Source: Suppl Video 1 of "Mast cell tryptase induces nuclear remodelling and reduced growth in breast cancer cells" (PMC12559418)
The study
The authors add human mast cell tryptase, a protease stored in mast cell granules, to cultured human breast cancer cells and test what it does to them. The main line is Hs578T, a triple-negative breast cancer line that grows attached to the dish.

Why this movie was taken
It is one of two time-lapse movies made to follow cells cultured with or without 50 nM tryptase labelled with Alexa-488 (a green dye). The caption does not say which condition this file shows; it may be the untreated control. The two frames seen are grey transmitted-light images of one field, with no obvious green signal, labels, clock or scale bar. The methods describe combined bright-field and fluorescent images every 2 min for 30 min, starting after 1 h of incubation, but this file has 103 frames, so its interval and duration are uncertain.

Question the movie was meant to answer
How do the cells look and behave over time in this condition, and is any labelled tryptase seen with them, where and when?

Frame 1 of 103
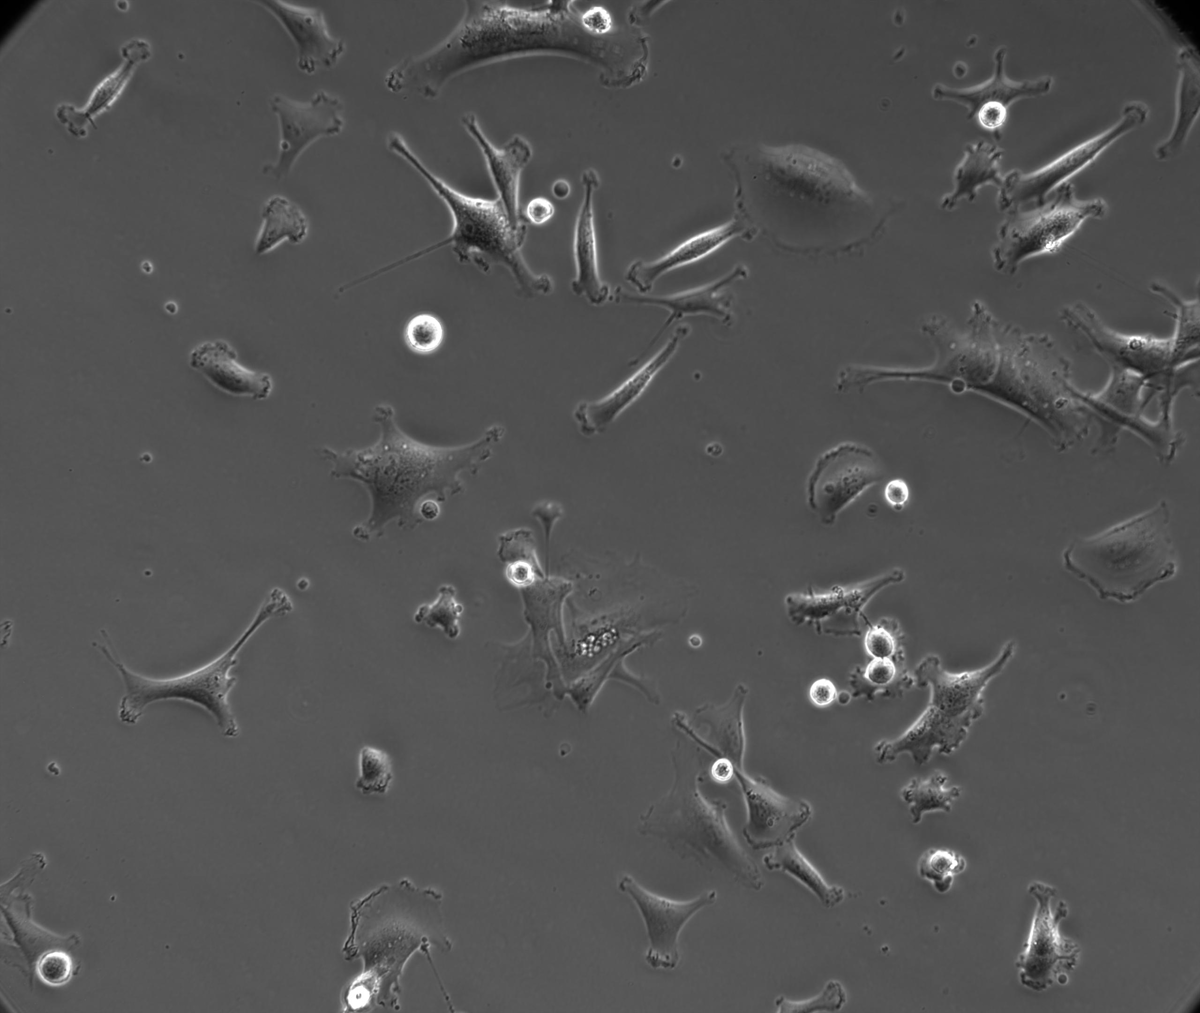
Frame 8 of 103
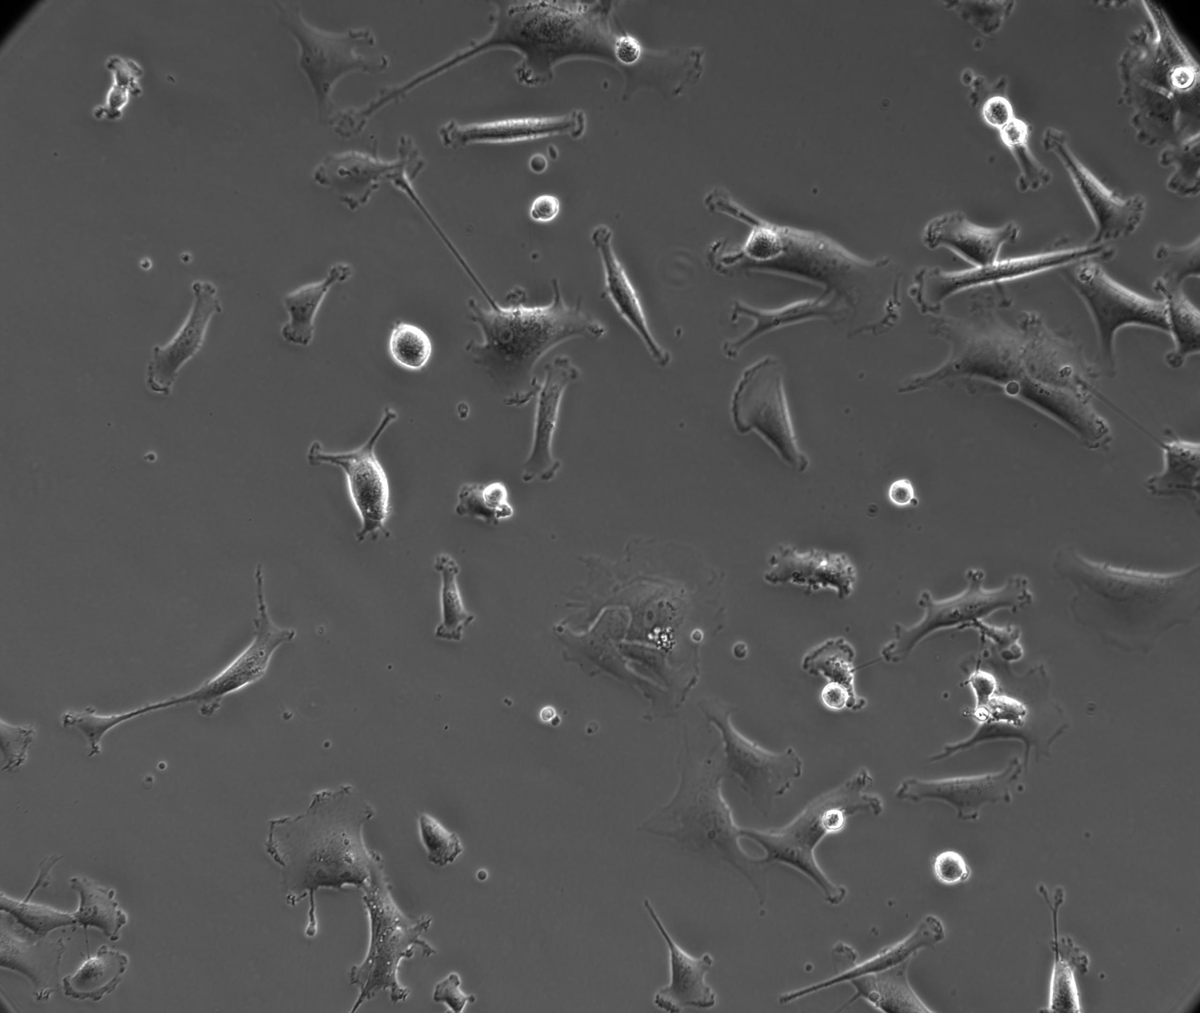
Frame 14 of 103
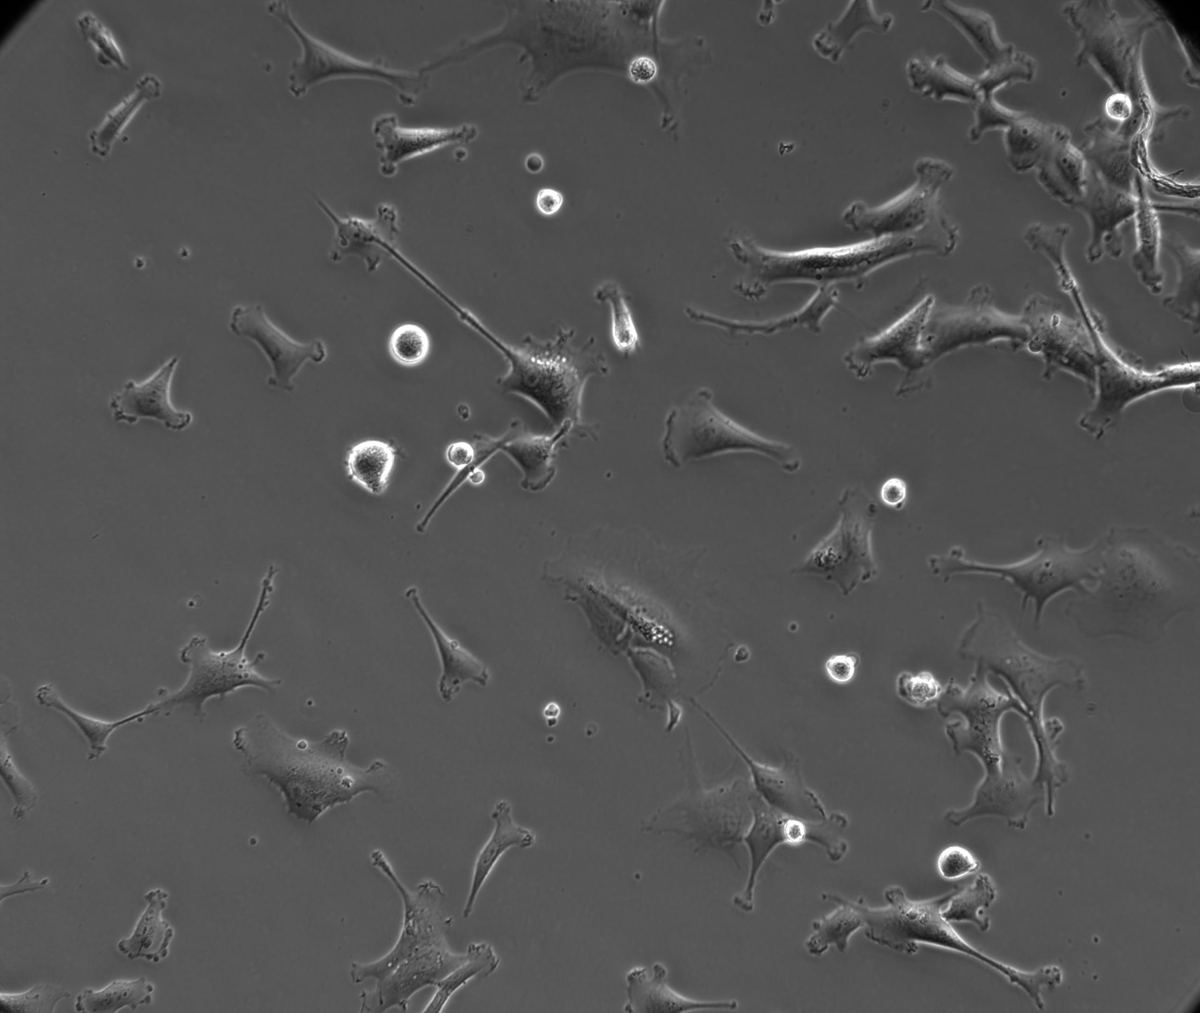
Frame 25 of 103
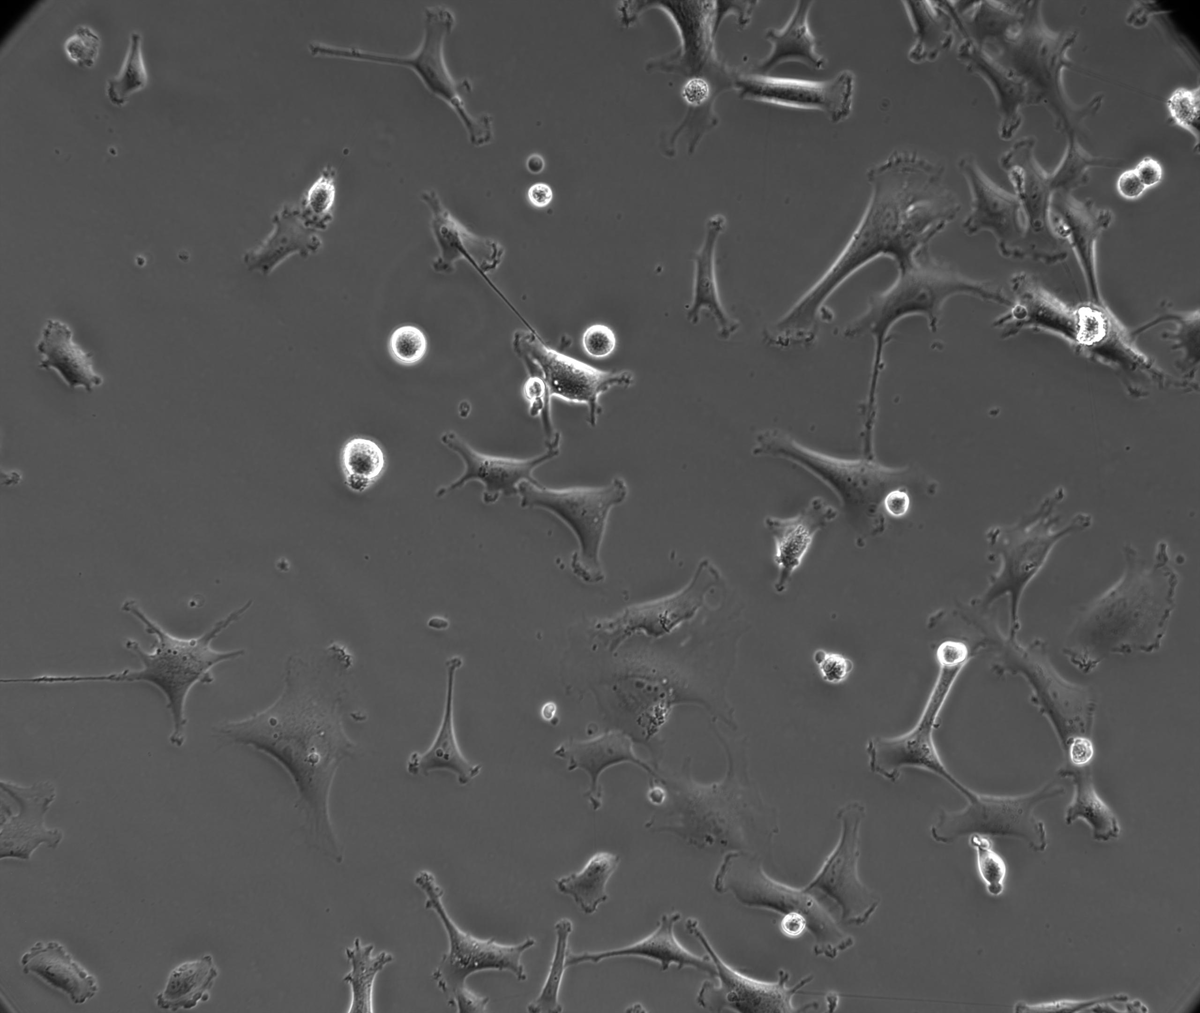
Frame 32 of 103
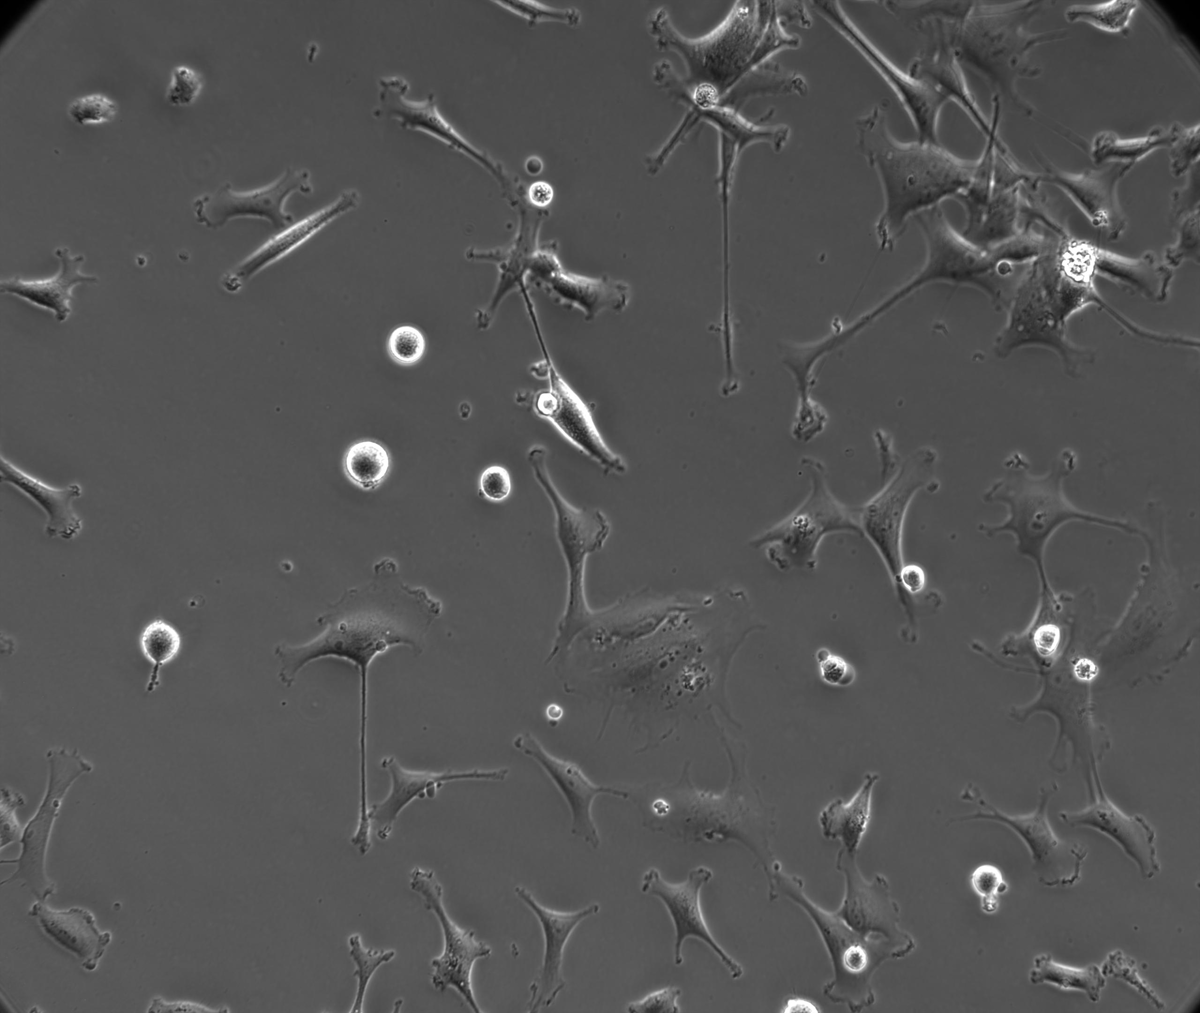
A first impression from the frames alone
A body that sat still for over 20 frames is picked up by a crawling cell and ends up over the cell centre. Seen: the sphere keeps its place from frame 1 to about 21. A cell arrives by frame 24, and from about frame 27 the sphere moves with it. It is first at the cell edge (frames 27-38), then lies over the cell body (frames 47-51), still bright. This is earlier than the carriage listed in the summary, and it has a clean before and after. Known: efferocytosis by non-professional cells and entosis can bring a corpse or cell inside another cell. Inference: movement from edge to centre suggests dorsal transport on rearward-flowing actin or true engulfment, and the lasting brightness argues against fast digestion. Cargo pick-up may be a normal activity of this culture, which matters when a labelled protein is later seen 'with' cells, because it could arrive on debris.

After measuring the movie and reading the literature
A carried "corpse" turns out to be alive
One small round body that sat still in the dish was picked up by a crawling breast cancer cell, carried for about 35 frames, then slid off and spread with ruffling edges, so this one was a living rounded cell, or a living piece of one, and not debris being digested.

Limits first. No z-stack, membrane dye or viability dye exists here, and the movie holds no confirmed engulfed body for comparison, so "outside rather than inside" is inferred. Spreading after a ride was seen in 1 of 9 carried bodies, picked by eye from two movies (6 main, 3 Video 2).

The first reader saw a bright sphere sit still, be picked up by a crawling cell and end over its centre. That is real. Its median step is 1.7 px per frame in frames 1-21 and 10.1 px in 22-57, while the field shifts by about 2.6 px at most. A cell touches it at 21-22; it rides mostly at the edge or on a thin process until about 44, then over the cell body until 56.

The reading as possible engulfment or debris does not hold for this body, because the window stopped just before the answer. At 57 the sphere turns smooth; at 58 it slides off and its bright ring falls from 215 to 107; at 59 it has a dark centre and ruffles; at 60 it is a spindle cell beside its former host, which carries nothing. No third cell is visible there at 57-59. Automatic outlines merge at this point, so the hand-over rests on viewed frames. A small motile cell consistent with it continues to frame 83, less certainly after 61.

A useful control is a sphere in Video 2 that no cell carried: it passes through the same steps to a flat cell in frames 2-6. This supports the focal body being an ordinary rounded living cell that spread late. It also means that the ride is not needed for spreading. Entosis with live exit remains possible at about one in ten.

Carriage is not tied to tryptase: it occurs in this movie, with no green, and in the labelled one. The paper uses the videos only for tryptase binding and uptake, and the passages found say nothing on carriage. The stated timing does not match the file.

The nearest known result is PMC8124513: viable floating cancer cells that suddenly attach. What is left as new is a single ride on a crawling neighbour before that step. Entosis with exit (PMC5624876) and corpse gathering by glia (PMC3312890) are further off. The reader's caution survives in part: round bodies move with their carriers, so label on a rider could be credited to the host; this was not tested. A bright round body on a cell should not be assumed dead or internalised.

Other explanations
1) Efferocytosis of a corpse. For: edge pick-up, later central position. Against: spreading and ruffling at 58-60. About 0.03 for this body; not excluded for the other 8, of which several are granular and look dying.
2) Entosis with live exit. For: live exit is known (4 of 13 traced MCF7 inner cells, PMC5624876), and the body is over the host centre in 45-56 and turns smooth just before leaving. Against: no vacuole rim by eye, halo kept, long spells on a narrow process; but there is no enclosed control. About 0.10.
3) Identity swap. Against: steps of about 10-15 px and no third cell at 57-59. Automatic object outlines merged with neighbours from 57 on, so this rests on viewed frames. About 0.04.
4) Drift, splice or duplicate frame: not supported by a check.
Within the favoured reading, a living fragment without a nucleus instead of a whole cell is about 0.15: masked area is about 560 px against about 1000-1580 for several other long-lived spheres, though two others are about 500-540 and fresh daughters look alike in size by eye.

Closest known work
Nearest: PMC8124513 (opened, passages): viable floating cells of C33a, SW620 and HeLa, mostly produced around division; sudden attachment of floating cells seen in time-lapse. Same: a rounded living cell attaches late. Left as new: the ride on a crawling neighbour before spreading, in Hs578T, n = 1.
PMC5624876 (opened, passages): entosis in attached A431 and MCF7; 4 of 13 inner cells exited; under brefeldin A a rounded or spread cell may sit on another. Differs: enclosure or drug treatment.
PMC7563411 (opened, passages): review; inner cells can stay viable and leave. Differs: enclosed.
PMC3312890 (opened, passages): astrocytes gather corpses towards the cell body; many only attached at day 1. Differs: dead cargo, host not migrating, engulfment shown by electron microscopy.
Hitchhiking and piggyback searches gave no direct match, but they match titles and abstracts only, so absence is weak evidence.

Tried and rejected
Host outlines by local texture failed or merged in many frames, so no host-relative speed is claimed. A still neighbour meant as a tracked reference was mis-seeded and its track came back empty. Automatic tracking of round bodies split the focal body at frames 29-31, so carried bodies were picked by eye and 9 is not a census. The nearest-object track after 61 hops and is not used alone. Object counting at the hand-over merged cells from frame 57 on, so it neither proves nor disproves a swap. Counts of round bodies (main about 7-10; Video 2 from 39 to 17-18) do not separate spreading alone from spreading after carriage, so no base rate is given. Went against my reading: 8 of 9 carried bodies not seen to spread; ring and mask area dip in some frames; spontaneous spreading without carriage; no enclosed control for the halo test.

